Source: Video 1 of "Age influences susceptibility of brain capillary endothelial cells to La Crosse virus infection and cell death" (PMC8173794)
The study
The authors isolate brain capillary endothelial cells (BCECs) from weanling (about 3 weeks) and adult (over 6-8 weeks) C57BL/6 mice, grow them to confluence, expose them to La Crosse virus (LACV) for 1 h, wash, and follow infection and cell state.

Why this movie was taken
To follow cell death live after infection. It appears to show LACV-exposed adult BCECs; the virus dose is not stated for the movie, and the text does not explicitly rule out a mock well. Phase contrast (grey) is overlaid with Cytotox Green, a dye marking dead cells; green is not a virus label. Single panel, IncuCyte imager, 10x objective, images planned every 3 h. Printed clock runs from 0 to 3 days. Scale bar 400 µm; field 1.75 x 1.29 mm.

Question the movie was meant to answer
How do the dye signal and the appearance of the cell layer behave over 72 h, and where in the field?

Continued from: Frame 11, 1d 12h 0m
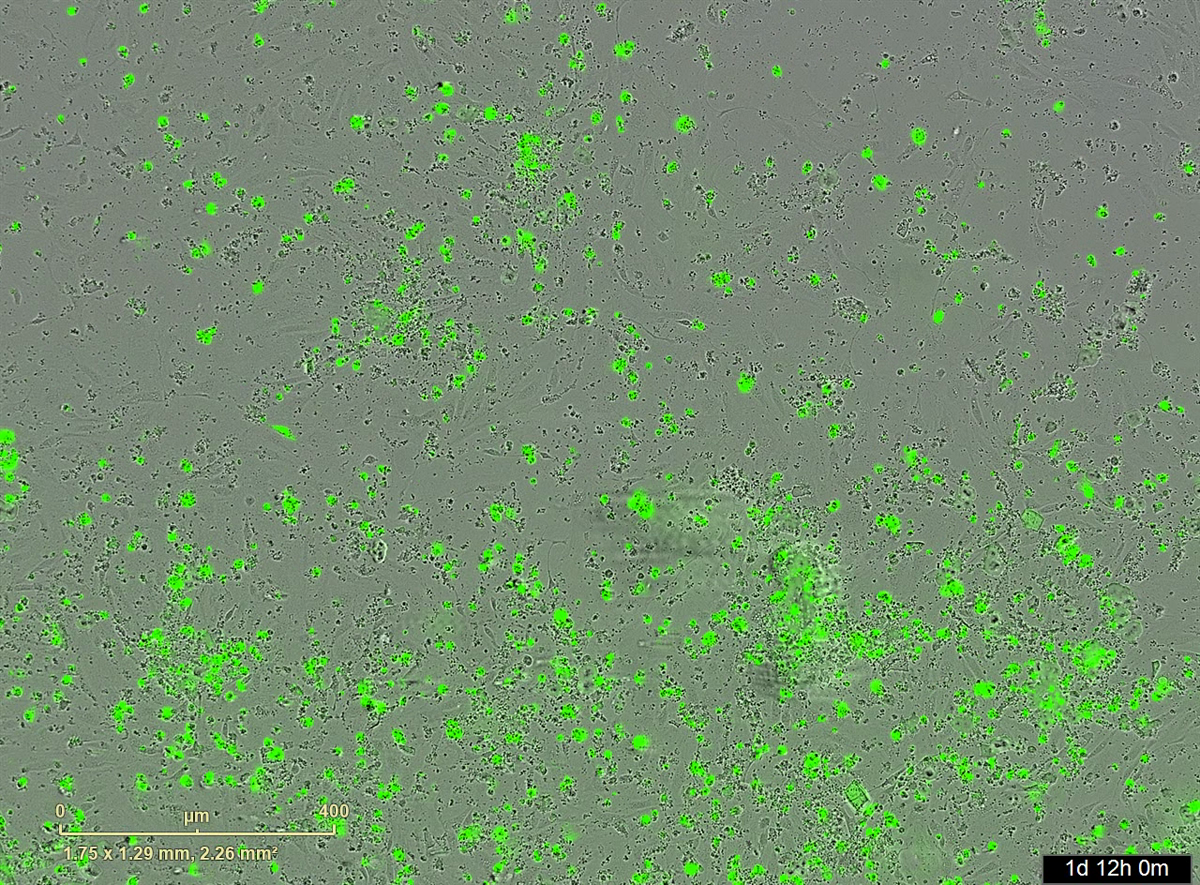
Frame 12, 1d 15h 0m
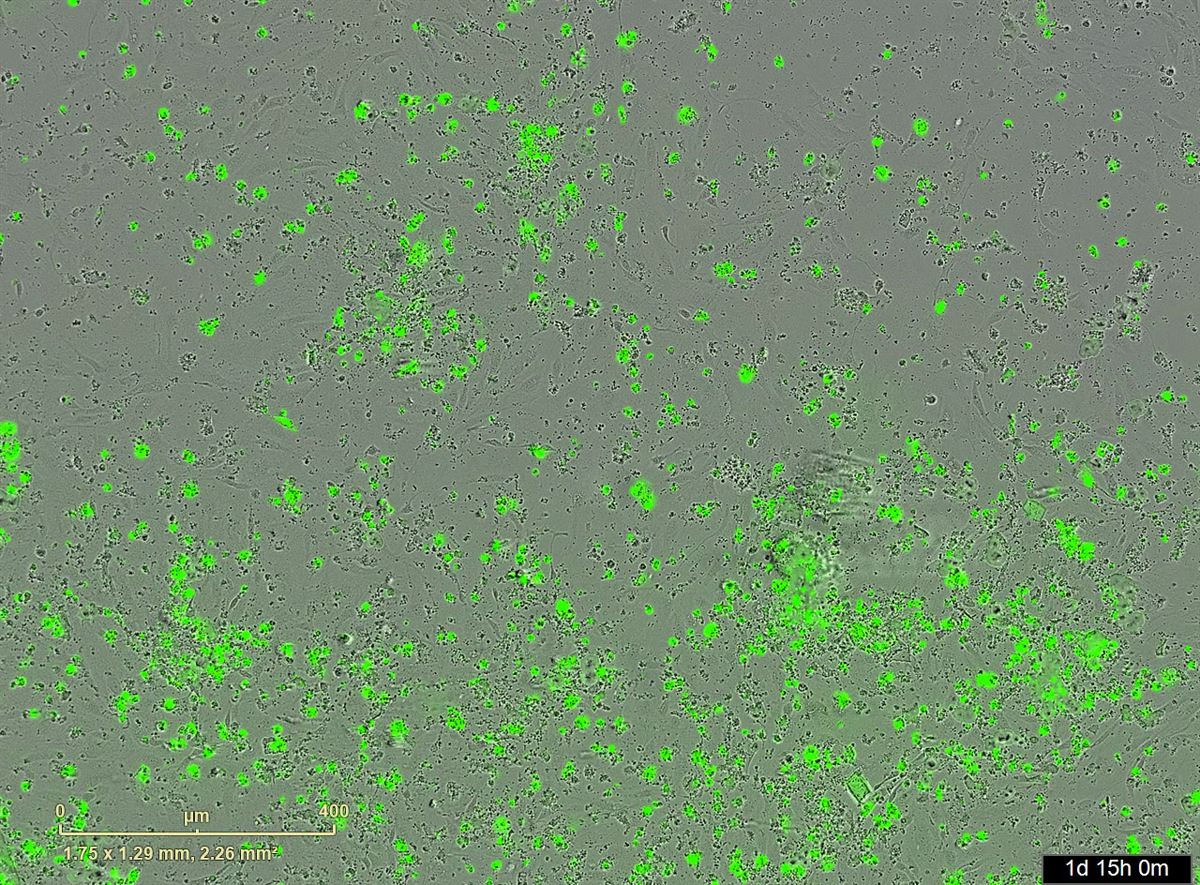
The endothelial layer loses several cells in view at 39 hours, still one by one rather than in a wave. The spindle cell right of centre that was flat at 33 hours and rounded at 36 now takes in Cytotox, completing its death within six hours. In the sparse upper right, two more cells that had contracted by 33 hours now stain, and a granular spindle cell nearby has just pulled in its processes and balled up while still excluding the dye. These bodies stay in place and follow recognisable cells, so they are deaths and not drifting remains.

Dead material above the layer keeps moving. The streaked shadow left of the lower-centre focus has cleared, uncovering flat, unstained cells with no obvious gap, while another now lies just above the focus. Floating material, perhaps the same aggregate, fits this better than local peeling.

The focus itself partly flattens. Its blurred, raised rim shrinks to the upper part, while sharp dye-positive bodies and granules show again below. This favours loose remains settling or dispersing over a growing patch of dying, lifting cells. The rounded bright body below centre has gone, so it was not firmly attached; it was probably a visitor, although a dead cell that detached would leave the same way. Broad, flat cells to the right of the focus keep their outlines with little dye.

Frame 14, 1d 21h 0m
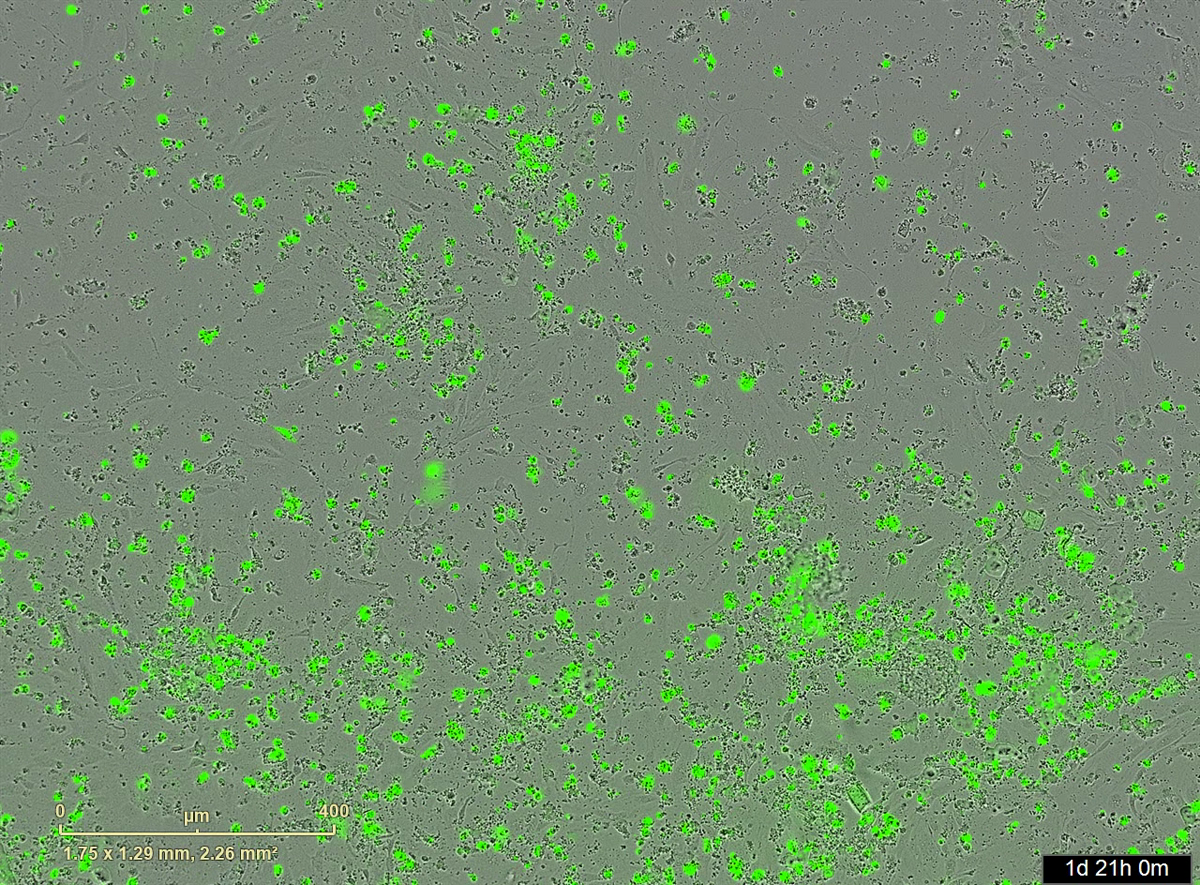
The endothelial layer keeps losing single cells at 45 hours, without a wave of death, although this is near the time when LACV lysis is seen in human neuron and astrocyte cultures [PMC6236894]. In the sparse upper right, the granular spindle cell that balled up at 39 hours has taken in Cytotox six hours later. Near the centre, another that contracted at about 36 hours stained by 42. Two further upper-right cells have now rounded or collapsed while still excluding the dye. Dye-positive bodies are a little more numerous than at 39 hours, in both halves of the field.

The streaked shadow above the lower-centre focus first slid a short way to its lower right and then cleared. It exposed ordinary remains and no obvious hole, which again supports floating material. Just right of and below the focus, a granular patch about 100 µm across now lies where the remains were sparser. Because it takes up little Cytotox, it is probably settled, DNA-poor debris, though cells fragmenting before their membranes fail cannot be excluded.

The upper-left focus keeps its granules but loses several dye-positive bodies, through removal or perhaps DNA breakdown. The paired bodies near centre dim and shrink, so they are less stable than I thought. A new blurred, dye-positive pair left of centre probably drifted in. Flat, unstained spindle cells remain between these sites, though their streams are harder to see than on the first day.

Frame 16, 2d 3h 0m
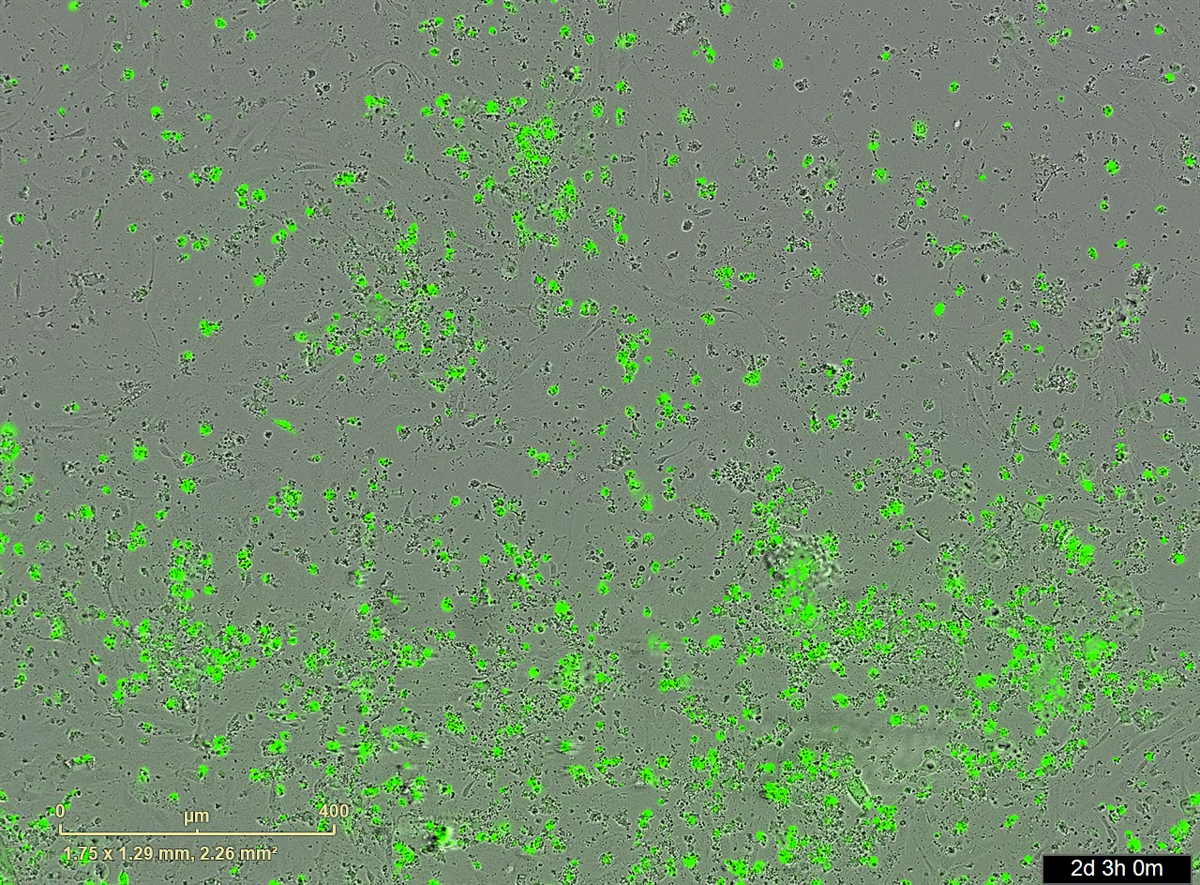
Cell loss from the endothelial layer continues at 51 hours as scattered deaths, several of them still in their dye-free stage. At the upper right edge, a cell that had collapsed to a tailed body by 45 hours now fills with Cytotox. Elsewhere in the upper half, rounded or shrunken bodies that still exclude the dye stay in place: one in the upper centre that appears at 48 hours, and others farther right that rounded between 39 and 45 hours. They could be dying cells whose membranes have not yet failed; a cell rounding to divide would normally re-spread within a scan or two.

A few existing remains dim while their granular outlines stay, including one in the upper centre. Dead cells do not reseal, so their DNA is probably degrading or leaking away, although focus could contribute. This affects few of them: about nineteen in twenty bright bodies keep at least half their signal over these six hours, and the number of dye-positive bodies rises slightly.

The blurred pair left of centre leaves early, confirming it was loose. The raised rim returns on the lower-centre focus, so its earlier flattening was temporary; resettling material or lifting cells both fit. Streaked shadows now cross below the focus, and a bright, blurred clump appears near the lower edge, probably floating in. Most neighbouring spindle cells stay flat and unstained.

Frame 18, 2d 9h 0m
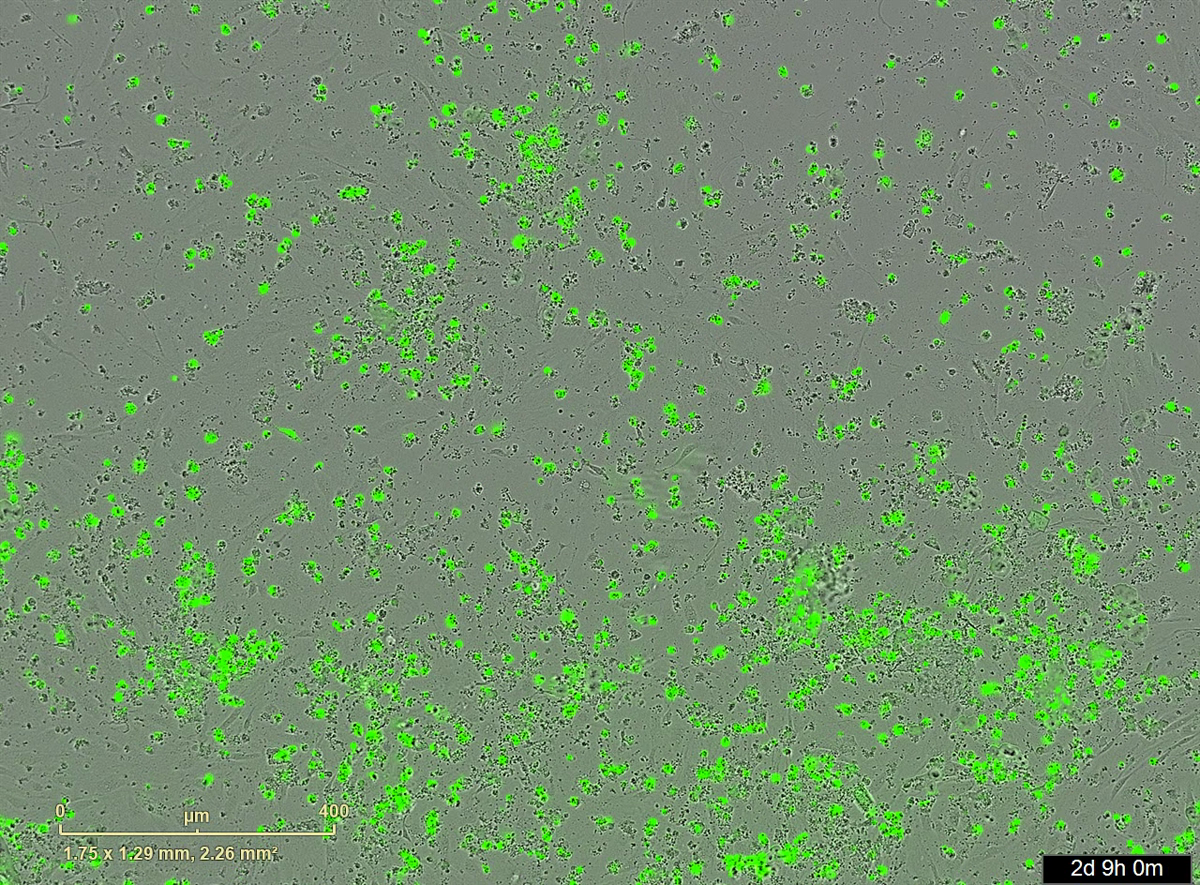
The endothelial layer loses a cluster of cells in its upper half by 57 hours, the clearest burst of single deaths so far but still not a wave. The rounded upper-centre body darkens, shrinks and admits Cytotox at one edge by 54 hours, so it was dying rather than preparing to divide. The rounded bodies farther right also stain by 54 hours and stay stained at 57, as do several others, including a cell that had rounded by 51 hours. At least a dozen lasting dye-positive sites appear in the upper half between 51 and 54 hours, more than in any later three-hour step so far. Drifting debris cannot explain those that follow a recognisable rounded cell.

The dead cover is also being repacked. In the lower-left focus, dye-positive bodies draw into a tighter, brighter cluster over six hours, while flat, unstained spindle cells show just below it with no gap. Compaction by crawling cells fits best, though a few fresh deaths could add signal. New dense clumps also form toward the lower edge. They probably include settled material, since the bright floating clump there breaks up or leaves and streaked aggregates pass nearby.

The raised rim on the lower-centre focus shrinks again without an obvious hole, so resettling remains look likelier than lifting cells. The streaked shadow below it clears, and another appears near the centre. No widening gap opens in the layer.

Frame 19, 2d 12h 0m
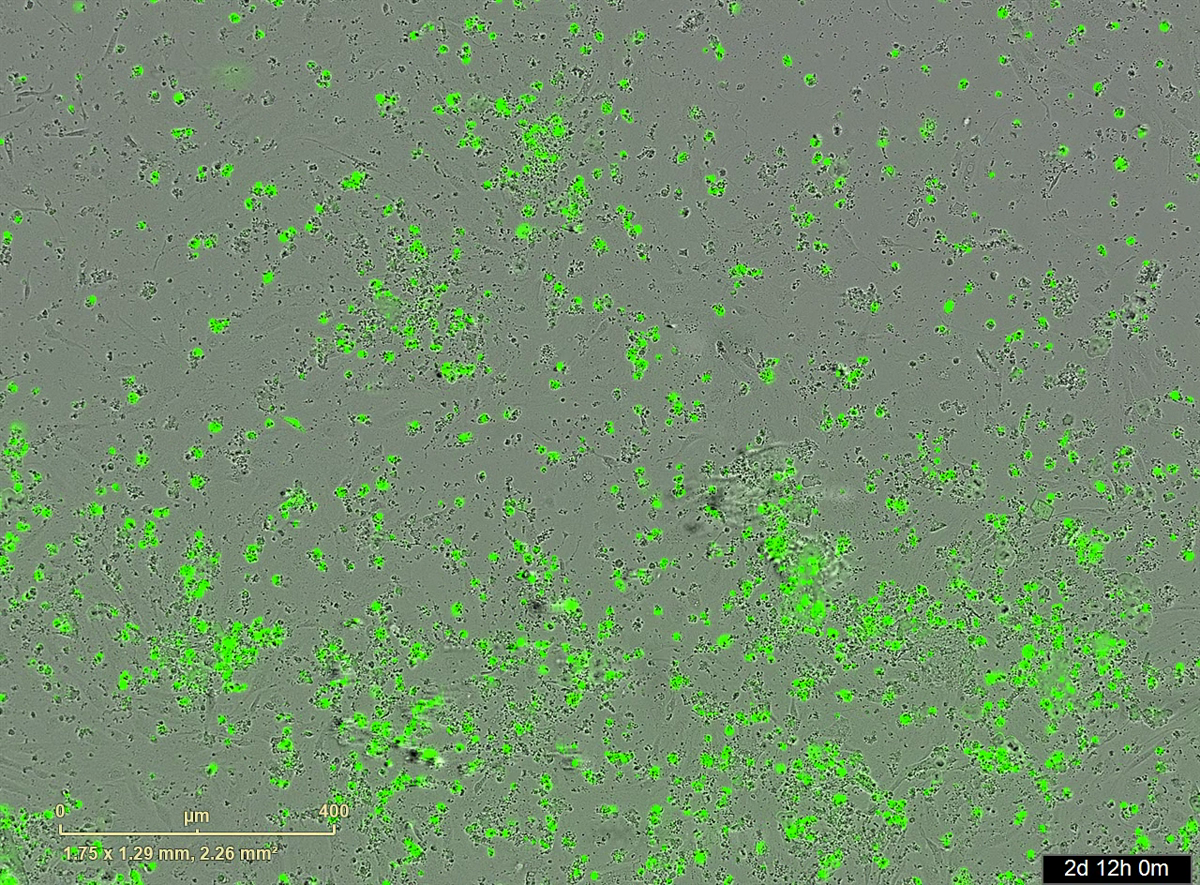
The endothelial layer goes on losing single cells at 60 hours, while loose material moves over it in several places at once. In the upper centre, a cell that had rounded into a granular body at 51 hours now takes in Cytotox, and at the right a cell that collapsed at 54 hours does the same. In the upper left, a slim spindle cell that was flat at 57 hours has rounded abruptly and still excludes the dye. These losses are dispersed, and no gap widens around them.

The shadow near the centre has cleared, leaving the dye-positive remains beneath it in place and no gap. Another now overlies the upper-left side of the lower-centre focus, where granular debris still shows through. Streaked dark-and-bright marks toward the lower left, and a faint dye haze in the upper left, also fit floating aggregates. One bright body that now seems to trail a streak was already there, so it is not a fresh death.

The focus gains a denser dye-positive clump on its upper-left edge. Settling debris is likely with aggregates so near, but a few new deaths are possible. The brightest clump along the lower edge has largely dispersed, so it was less settled than I suggested. Slender cells left of the focus keep their processes and exclude Cytotox.

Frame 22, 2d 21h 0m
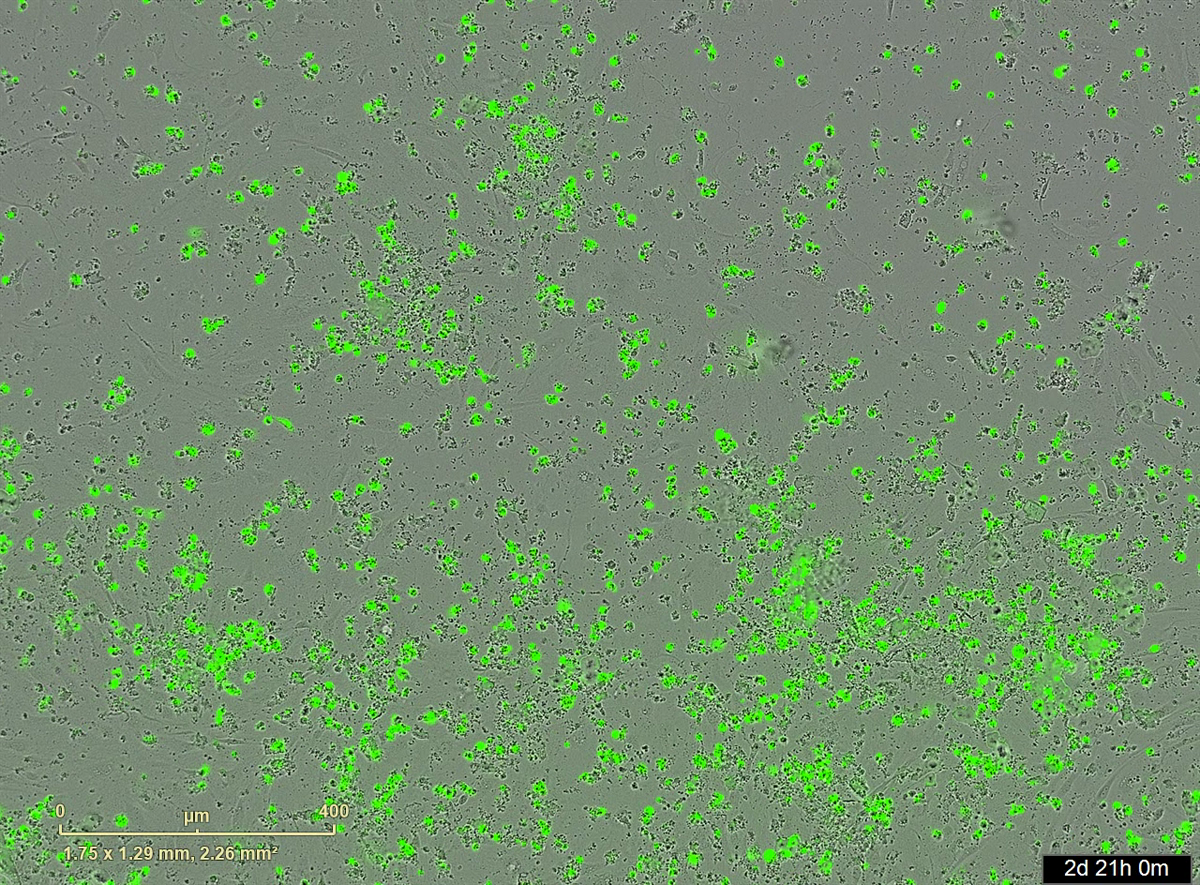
At 69 hours the endothelial layer still thins by single deaths rather than a wave, late in the planned 72-hour watch. The upper-left spindle cell that rounded at 60 hours takes in Cytotox within nine hours. A granular cell near the centre, drawn up and fragmenting at 60 to 63 hours, stained by 66, and an upper-right cell that had collapsed by 66 stains now. Flat, unstained cells and their long, fine processes persist left of the lower-centre focus, but the aligned streams are harder to see than on the first day.

The shadow on the upper-left side of that focus stays for at least six hours, then clears by 69 hours, exposing granular remains and dye-positive bodies without an obvious hole. The raised rim below it flattens in the same scan. Loose aggregates could have shifted at both sites, but this scan is also sharper overall, so a different focal plane could explain the joint change.

The dense clump I described on the focus's upper-left edge had already dispersed by 63 hours, so it was not a stable cluster of new corpses. Another compact dye-positive clump appears above the focus and probably moves or rearranges between scans, though separate arrivals are possible. New blurred, weakly dyed bodies near centre and in the sparse upper right look afloat. Neither the deaths nor the survivors show whether virus is replicating.

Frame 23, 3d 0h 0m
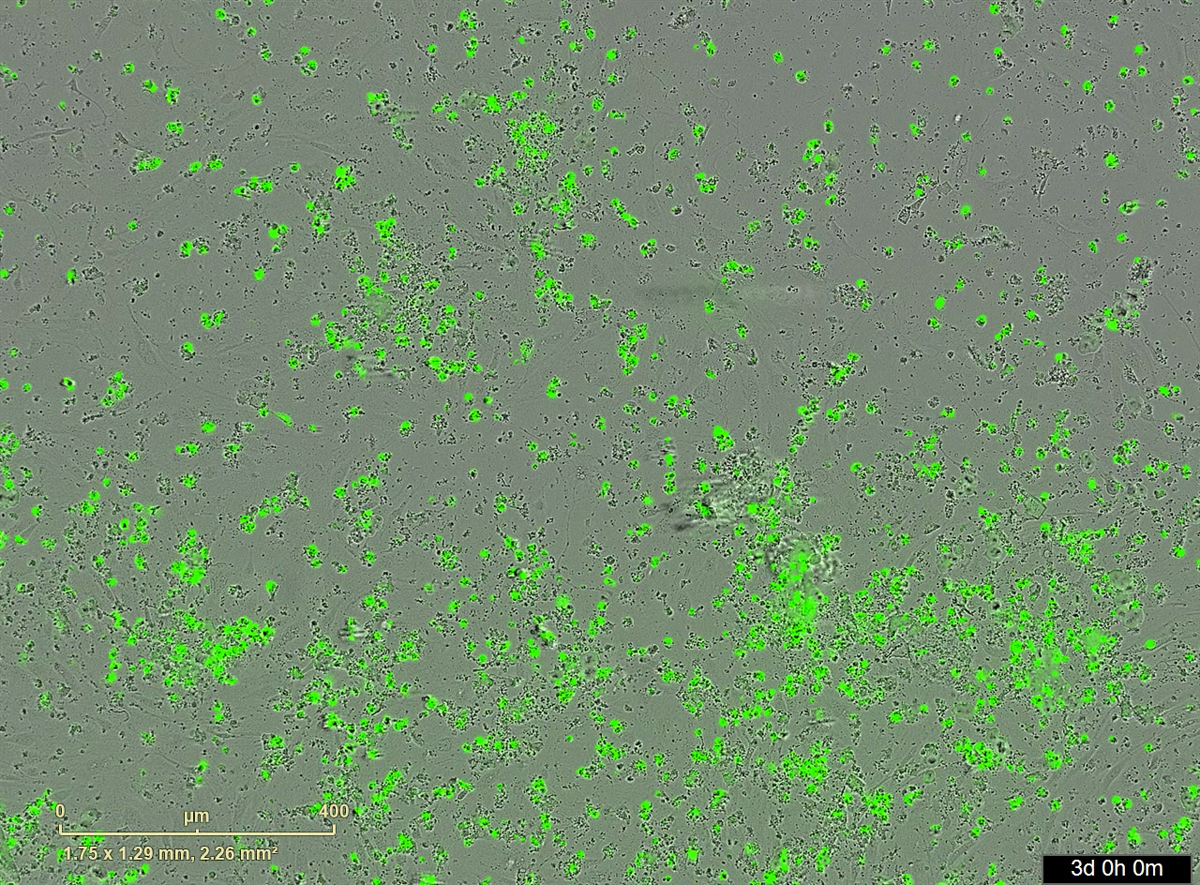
The endothelial layer reaches 72 hours without a wave of death, but after a steady trickle of it. Dye-positive bodies have become roughly half again as numerous as at 9 hours, in the upper half as well as the lower, and many in the upper half followed a flat cell that shrank and then took in Cytotox. Flat cells with fine processes still exclude the dye between the foci, and no widening gaps open, although the streams are fainter than on the first day. Survivors may have spread to cover the losses.

The blurred bodies near centre and in the sparse upper right have gone without leaving holes, so they were afloat. The streaked shadow above and left of the lower-centre focus returns where it lay before 69 hours, with similar dark marks, and the raised rim becomes prominent again. Their joint disappearance and return fits material resting or tethered at one place, seen at a slightly different focus, better than progressive peeling, though some lifting remains possible. The compact clump above the focus keeps its place this time, so it is at least temporarily attached.

Cytotox stays densest in the lower half, around existing remains. If these cells were infected, most resisted or delayed killing, but low infection or ordinary culture loss could look similar. Distinguishing these needs a virus readout and a mock well.

